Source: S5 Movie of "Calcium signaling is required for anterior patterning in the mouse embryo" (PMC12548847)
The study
The authors use a genetically encoded calcium reporter mouse line to film calcium activity live in embryos from E0.5 to E5.5, and test what calcium signaling does in the embryo at E5.5.

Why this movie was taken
It is the E2.5 (pre-implantation) part of the stage-by-stage description. The embryo is freshly dissected, untreated and kept in culture medium at 37 °C on a confocal microscope. It comes from a GCaMP6f x mT/mG cross. GCaMP6f (labelled EGFP-GCaMP6f, shown in a purple-to-orange/yellow scale) is brighter when calcium is higher; membrane-tdTomato (mem-tdTom, white) outlines the cells (blastomeres). Left panel: both channels. Right panel: GCaMP6f alone, same view. It appears to be a single optical section. The printed clock runs from 0 to 590 s over 60 frames, so about 10 s per frame; the caption says every 5 s for 10 min. Scale bar 25 µm.

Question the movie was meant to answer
How is the calcium reporter signal distributed in the cells at this stage, and does it change over about 10 minutes?

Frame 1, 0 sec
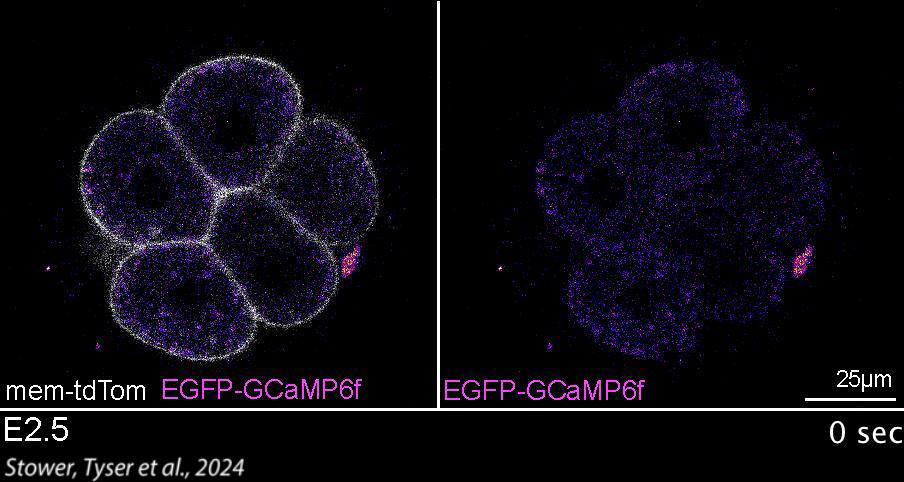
This is a mouse embryo at about the 8-cell stage, before the inner cell mass and trophectoderm have separated. Five blastomeres, each with a free outer face, press against each other along flattened contacts outlined by mem-tdTom; a diffuse mem-tdTom patch in one cleft is probably the grazed surface of another cell out of plane. The outer faces still bulge with clefts between them, so the embryo is not fully compacted. In other work, actomyosin contractility opens the contact angle from about 87° to 147° during the 8-cell stage [PMC8096435].

Resting blastomeres keep cytosolic calcium near 100 nM by pumping it into the ER and out of the cell; release through IP3 receptors or entry across the membrane can raise it within seconds. The large oscillations that follow fertilisation stop as pronuclei form [PMC4058113], so the movie asks whether any spontaneous signalling persists here.

At this moment the blastomeres look calcium-quiet: GCaMP6f is dim throughout the cytoplasm, and no cell stands out as firing. The dark centres in several cells are probably interphase nuclei from which the reporter is largely excluded, not nuclei with low calcium. Small brighter specks, some near the outer cortex, could be local calcium, clustered reporter, autofluorescent vesicles or noise; only their persistence can tell. The bright body outside the blastomeres, about 10 by 5 µm, shows no clear mem-tdTom outline; it is perhaps a polar-body remnant, cell fragment or debris, with high calcium or autofluorescence.

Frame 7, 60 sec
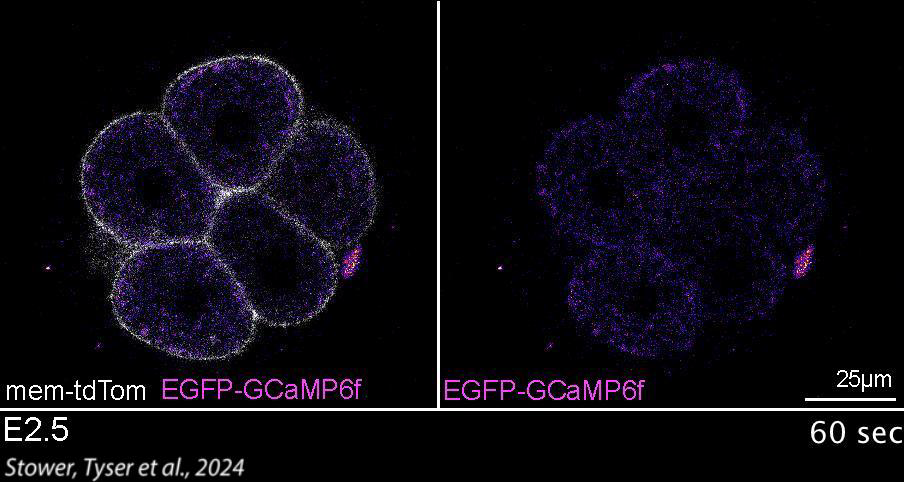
The blastomeres hold their calcium at rest through this first minute. GCaMP6f stays dim in all five, and no cell brightens and recovers, nor does any rise pass from one cell to its neighbour. Pumps and leaks are probably in balance, with IP3 receptors mostly closed. A minute is still short: fertilised mouse eggs fire roughly once every four minutes (about 47 spikes in 3 h 18 min in one study [PMC4058113]), and a brief local release could fall between frames taken 10 s apart.

Most single-frame cytoplasmic specks do not recur, so they are better read as noise than as calcium puffs. Taken over the whole minute, though, fixed brighter puncta remain in most blastomeres, many of them in a row just under the free outer surface. Their fixed position fits vesicles, organelles or clustered reporter better than signalling. The body outside the blastomeres stays bright throughout, as expected of a dying fragment or autofluorescence rather than a firing cell.

The mem-tdTom outlines and clefts keep their shape; compaction takes hours.

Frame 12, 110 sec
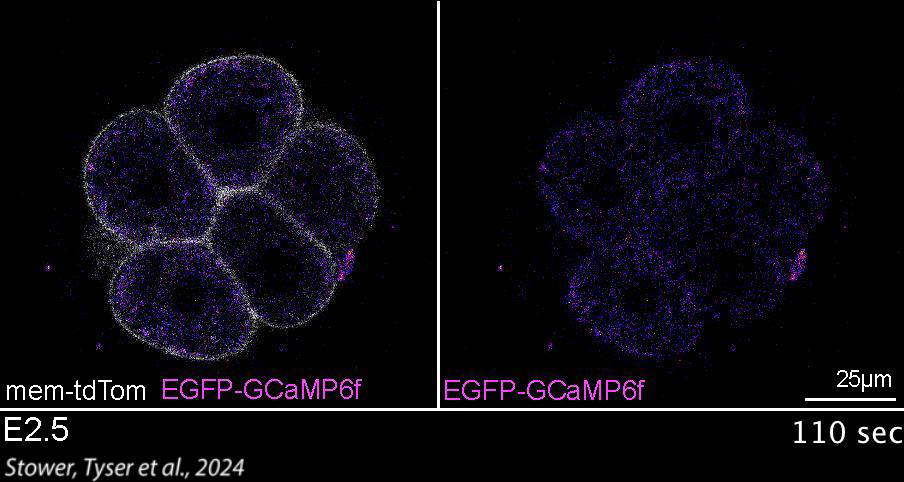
The blastomeres stay calcium-quiet into the second minute. GCaMP6f flickers only as speckle in their cytoplasm, with no rise that builds, spreads or decays over successive frames. The blastomere beside the bright outside body is consistently dimmer than its neighbours, with cytoplasm little more than half as bright as in the three brightest cells even well away from its nucleus. Because that difference is steady and not confined to the nucleus, it probably reflects less reporter or a deeper position rather than a calcium event; GCaMP6f brightness alone cannot separate reporter amount from resting calcium.

The clearest change is outside the blastomeres: the bright body narrows, moves about 1.5 µm toward the embryo and loses about a quarter of its signal over about 50 s. It is probably a loose fragment or polar body tilting or drifting out of the optical section, since its outline and position change along with its brightness. A fall in its calcium or bleaching is possible but less likely to move it or change its shape. It still shows no firing-like pulse.

The mem-tdTom outlines have faded by about 15% since the start without changing shape, probably from bleaching.

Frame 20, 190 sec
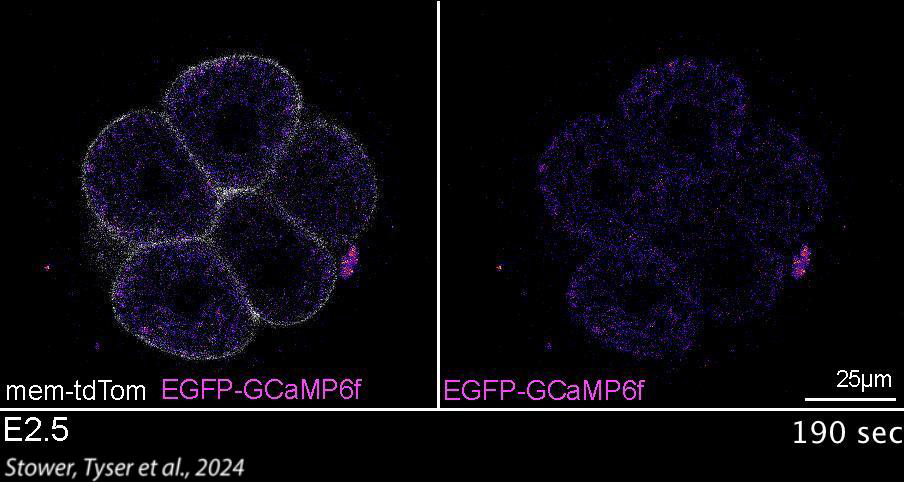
The blastomeres keep their calcium at rest past three minutes. GCaMP6f stays low in all five, with no rise that builds and decays and nothing passing across their shared contacts. Any synchronous or cell-to-cell signal lasting more than 10-20 s should have shown in this section; briefer puffs, or rises too small for this dim reporter, could still be missed.

The dark centres stay in place in four blastomeres, about 11-13 µm across, which supports the reading of intact interphase nuclei that exclude the reporter. None of these cells shows nuclear breakdown or cleavage. The blastomere beside the outside body remains the dimmest, again a steady difference rather than an event.

The body outside the embryo gradually brightens again and regains its width. Because its outline and signal recover together, a loose fragment or polar body tilting or drifting back into the section is more likely, and irreversible bleaching cannot explain it. A slow calcium rise inside it is not excluded, but the neighbouring blastomere shows no response.

The mem-tdTom outlines continue to dim evenly, now by about a quarter since the start, while GCaMP6f in the cytoplasm holds nearly steady. That fits bleaching of the membrane marker rather than loss of membrane or of focus.

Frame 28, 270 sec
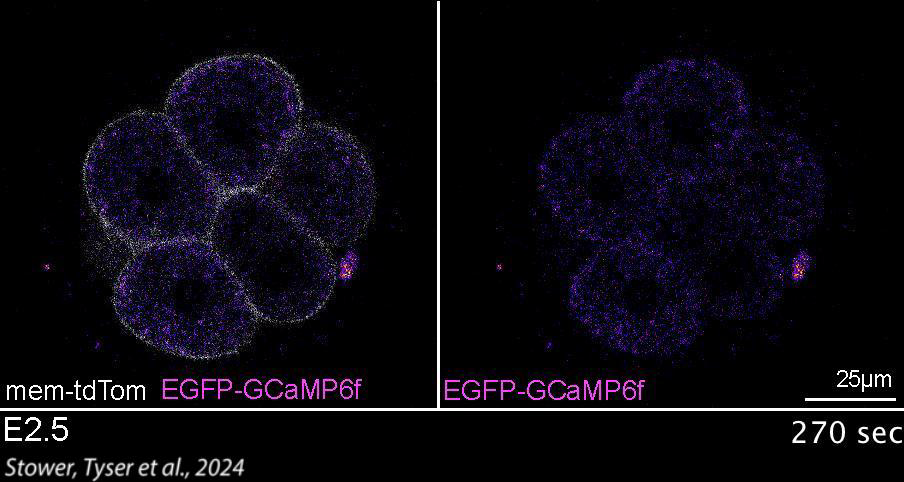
The blastomeres still hold their calcium at rest at four and a half minutes. GCaMP6f remains low in all five, with no rise that builds, spreads through a cell or crosses a contact. The cell beside the outside body is still the dimmest and the reporter-poor nuclei persist, so the differences between cells continue to look like reporter level or depth rather than activity.

The brighter puncta recur at the same places under the free outer surfaces of most blastomeres. They are most prominent in two neighbours, including beside the clefts at their flanks, and in the cell on the opposite side of the embryo from these clefts' outer puncta they also run through deeper cytoplasm. They neither spread nor trigger a wider rise, so vesicles, organelles or clustered reporter remain more likely than calcium release; weak local entry at the membrane cannot be ruled out at this signal level.

The body outside the embryo shortens from about 10 to 9 µm while staying bright. This supports a loose fragment or polar body shifting through the section, although shrinkage of a dying fragment is also possible. The neighbouring blastomere again does not respond.

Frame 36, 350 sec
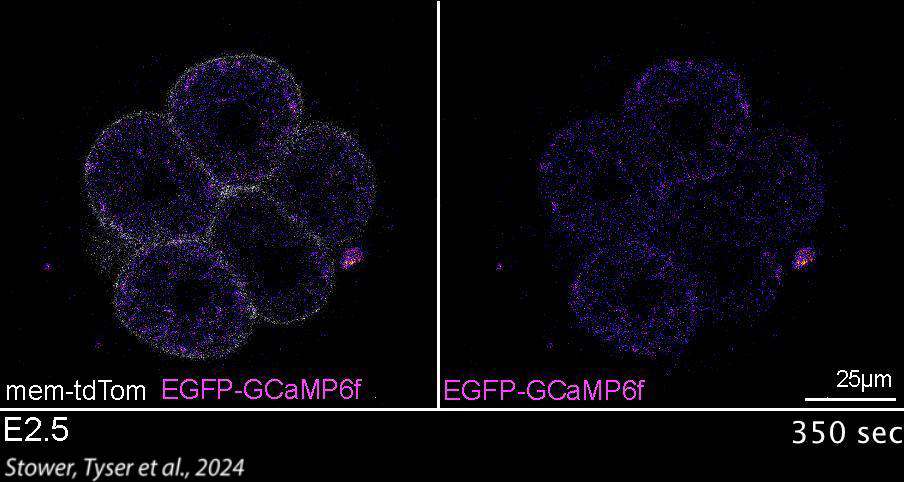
The blastomeres remain calcium-quiet almost six minutes in. GCaMP6f stays low in all five, with no rise that builds and decays in one cell or passes to another, so release and entry are probably still balanced by pumping.

The outermost cytoplasm of most blastomeres keeps its fixed puncta. At the latest time point one stands out on the flank of the blastomere furthest from the loose body, and another at least as bright in a neighbouring blastomere beside its own cleft. Both have been in those places since early on, their brightness stays within its usual frame-to-frame scatter, and the cytoplasm beneath does not respond. Vesicles, organelles or clustered reporter just under the membrane still fit best; a local calcium entry would need to be seen rising and fading.

The body outside the embryo first shrinks to about 6 µm long near 300 s, then enlarges to about 8 µm and turns its long axis by roughly 30° or more by 330-350 s while staying bright. This reversal weakens the earlier suggestion of a shrinking, dying fragment and favours a loose fragment or polar body rocking through the section. Its brightness changes therefore cannot be read as calcium pulses.

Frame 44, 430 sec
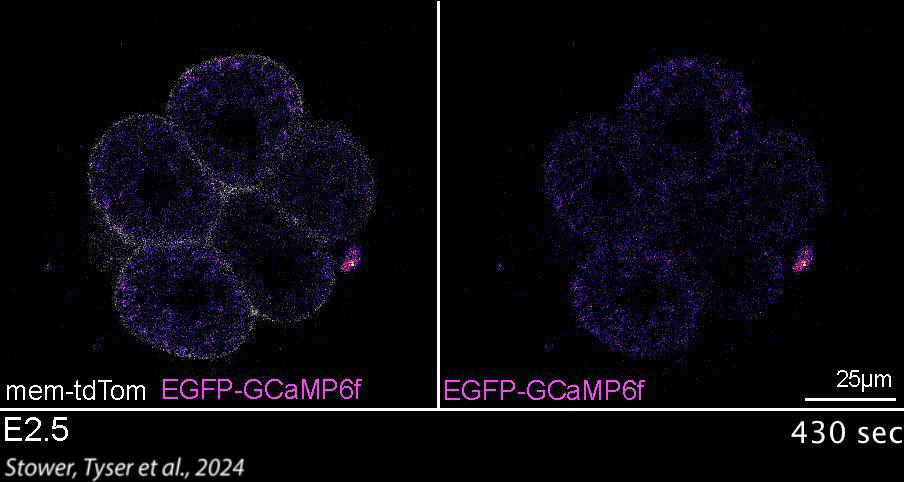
The blastomeres remain calcium-quiet past seven minutes. GCaMP6f stays low in all five, and no rise builds and decays in one cell or crosses a contact, so resting calcium is probably still held by pumping against small leaks.

The puncta along the flank of the blastomere furthest from the loose body vary from frame to frame without spreading, but over the whole interval they are as bright as before. That cell's free face starts to draw inward by about 1 µm, and its cortical puncta move with it. They therefore behave as structures attached just under the surface, which argues against calcium puffs and fits vesicles, organelles or clustered reporter. The top and bottom faces of the embryo hold still, so a tilt of this side of the embryo is more likely than a drift of the whole; a small change in the cell's own shape is possible.

The reporter-poor nuclei keep their places, and nothing suggests nuclear breakdown.

The body outside the embryo swings upright by about 380 s, then tilts again by 430 s, and stays bright throughout, consistent with a rocking fragment or polar body. The mem-tdTom outlines are down to about half their starting brightness, while cytoplasmic GCaMP6f is nearly unchanged.

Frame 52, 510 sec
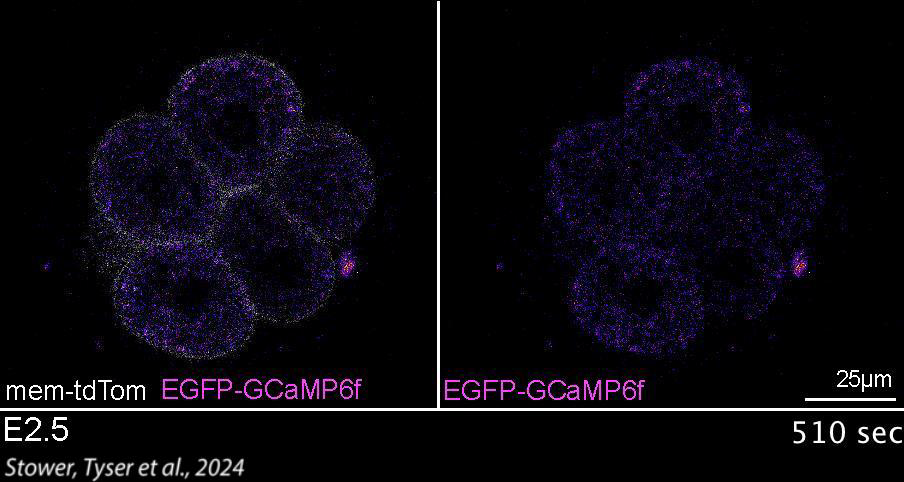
The blastomeres are still calcium-quiet at eight and a half minutes. GCaMP6f stays low in all five, with no rise that builds and decays or crosses a contact, so calcium release and entry are probably still matched by pumping.

The blastomere furthest from the loose body keeps drawing its free face inward, by about 1 µm more, while its reporter-poor nucleus becomes smaller and less distinct than at the start. Most likely this cell is tilting or sliding through the section, so that the nucleus is now cut off-centre. The diffuse mem-tdTom patch in the cleft beside it has been there since the start; it looks broader now mainly because the sharp outlines have bleached more than the patch. The blastomere beside the outside body keeps its nucleus as before. Cytoplasm around that nucleus is dim too, so cutting through more nucleus cannot explain its low signal; less reporter or deeper position is more likely, though lower resting calcium remains possible.

The cortical puncta persist and move with the surface without spreading, still favouring vesicles, organelles or clustered reporter. The outside body becomes more compact and somewhat dimmer, as a rocking fragment would.

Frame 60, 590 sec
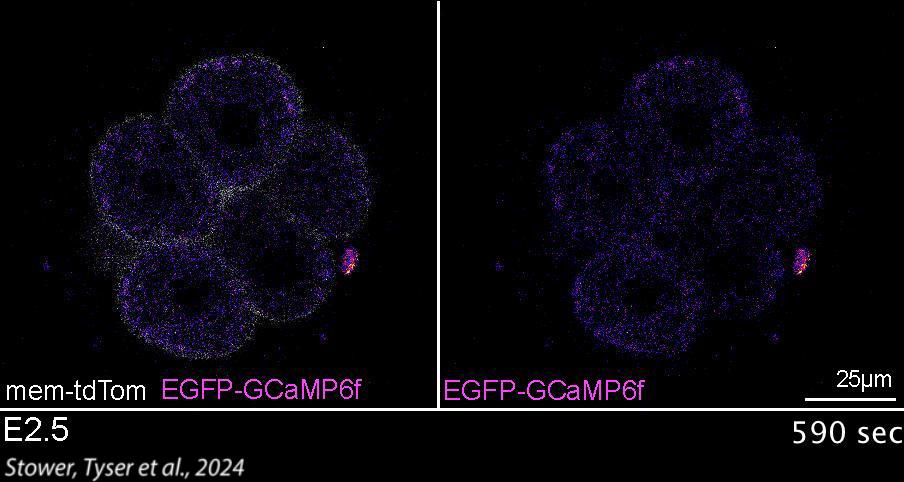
The blastomeres end the ten minutes as they began, with calcium apparently held at rest. GCaMP6f stays low and grainy in the cytoplasm of all five; each cell's mean signal has changed by no more than about 7% since the start, and no rise builds and decays in one cell or crosses a contact. At this embryo's E2.5 stage, then, the section shows no large or coordinated calcium signal. The limits are real: blastomeres outside the section were not seen, rarer events could be missed, and nothing here tests how well this dim reporter responds in blastomeres.

The puncta under the outer surfaces persist without spreading, which still favours vesicles, organelles or clustered reporter over calcium release. The nucleus of the blastomere furthest from the loose body stays less distinct than at the start, and that cell's free face now lies nearly 3 µm further in, so it has probably shifted in the section rather than changed its calcium. The other three sectioned nuclei remain intact with no sign of division.

Mem-tdTom outlines are down to about 40% of their starting brightness; GCaMP6f in the same section barely changed, so bleaching of the membrane marker is the likely cause.

The body outside the embryo becomes a little more intense without changing its size, while the adjacent blastomere stays dim, consistent with a rocking fragment or polar body, though its own calcium cannot be judged.

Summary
This roughly 8-cell embryo holds its blastomeres at a quiet calcium level throughout the ten minutes. In other cells, pumps clear calcium into the ER and out of the cell, while IP3 receptors or membrane channels can raise it within seconds; that balance probably operates here but was not tested. From 0 to 590 s, GCaMP6f stays low and grainy in the cytoplasm of all five sectioned blastomeres. Each cell's mean signal drifts by no more than about 7% and scatters by only 2-3% from frame to frame; no rise builds and decays in a cell or crosses a contact. Reporter-poor centres in four cells, probably interphase nuclei, persist, and no cell divides. The blastomeres keep their flattened contacts and bulging outer faces, as expected because compaction takes hours. One blastomere's free face moves inward by nearly 3 µm, mostly after 350 s, while its nucleus becomes less distinct, probably because that side tilts through the section. Mem-tdTom outlines fade smoothly to about 40% by 590 s while GCaMP6f barely changes, so bleaching is likelier than focus drift or membrane loss. A bright body outside the blastomeres dims and narrows by 110 s, recovers by 190 s, shortens to about 6 µm near 300 s and then keeps turning, as a rocking fragment or polar body would.

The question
GCaMP6f signal is low in the blastomere cytoplasm, reduced over the probable nuclei, and weakest in the blastomere beside the outside body. It is not purely diffuse: beneath single-frame noise lie fixed puncta in most blastomeres, many in a row under the free outer surface. This distribution does not clearly change over ten minutes, and no frame shows a transient or wave. The movie answers partly. A whole-cell rise of about 10% lasting even one frame should have stood out, and in this study's E5.5 movie the same reporter line shows flashes several-fold above baseline lasting about 15-30 s. So large or coordinated signals in this section are unlikely, but brief puffs, weak rises, rarer events or activity in unseen cells are not excluded. Fertilised eggs fire about every four minutes [PMC4058113], so a rhythm of that kind would probably have been caught. One embryo, without a test of how its own reporter responds, cannot establish quiescence for the whole stage.

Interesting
1. The blastomere beside the outside body stays dimmer than its neighbours, with cytoplasm little more than half as bright as in the three brightest cells. It may carry less reporter, lie deeper or have lower resting calcium. I am confident of the difference but not its cause. Z-stacks with a calcium-independent reference for reporter amount, followed by ionomycin, would help separate these.

2. Puncta under the outer cortex keep their places for minutes and move with the surface when it shifts, so they are probably structures rather than calcium puffs. Vesicles, clustered reporter or autofluorescent organelles are likeliest; in mouse oocytes flavin autofluorescence follows mitochondria [PMC12835920]. In other work, 8-cell blastomeres build an apical domain at the centre of the contact-free surface [PMC5300053], so a link is possible but speculative. Reporter-free embryos, a mitochondrial dye, an apical marker and calcium chelation could test this.

3. The outside body is much brighter than the blastomeres but shows no clear mem-tdTom outline. A polar body or dying fragment with raised calcium, or autofluorescent debris, could explain this; its identity is uncertain. DNA and viability dyes, spectral imaging and a reporter-negative embryo would distinguish them, while z-stacks would test the rocking interpretation.

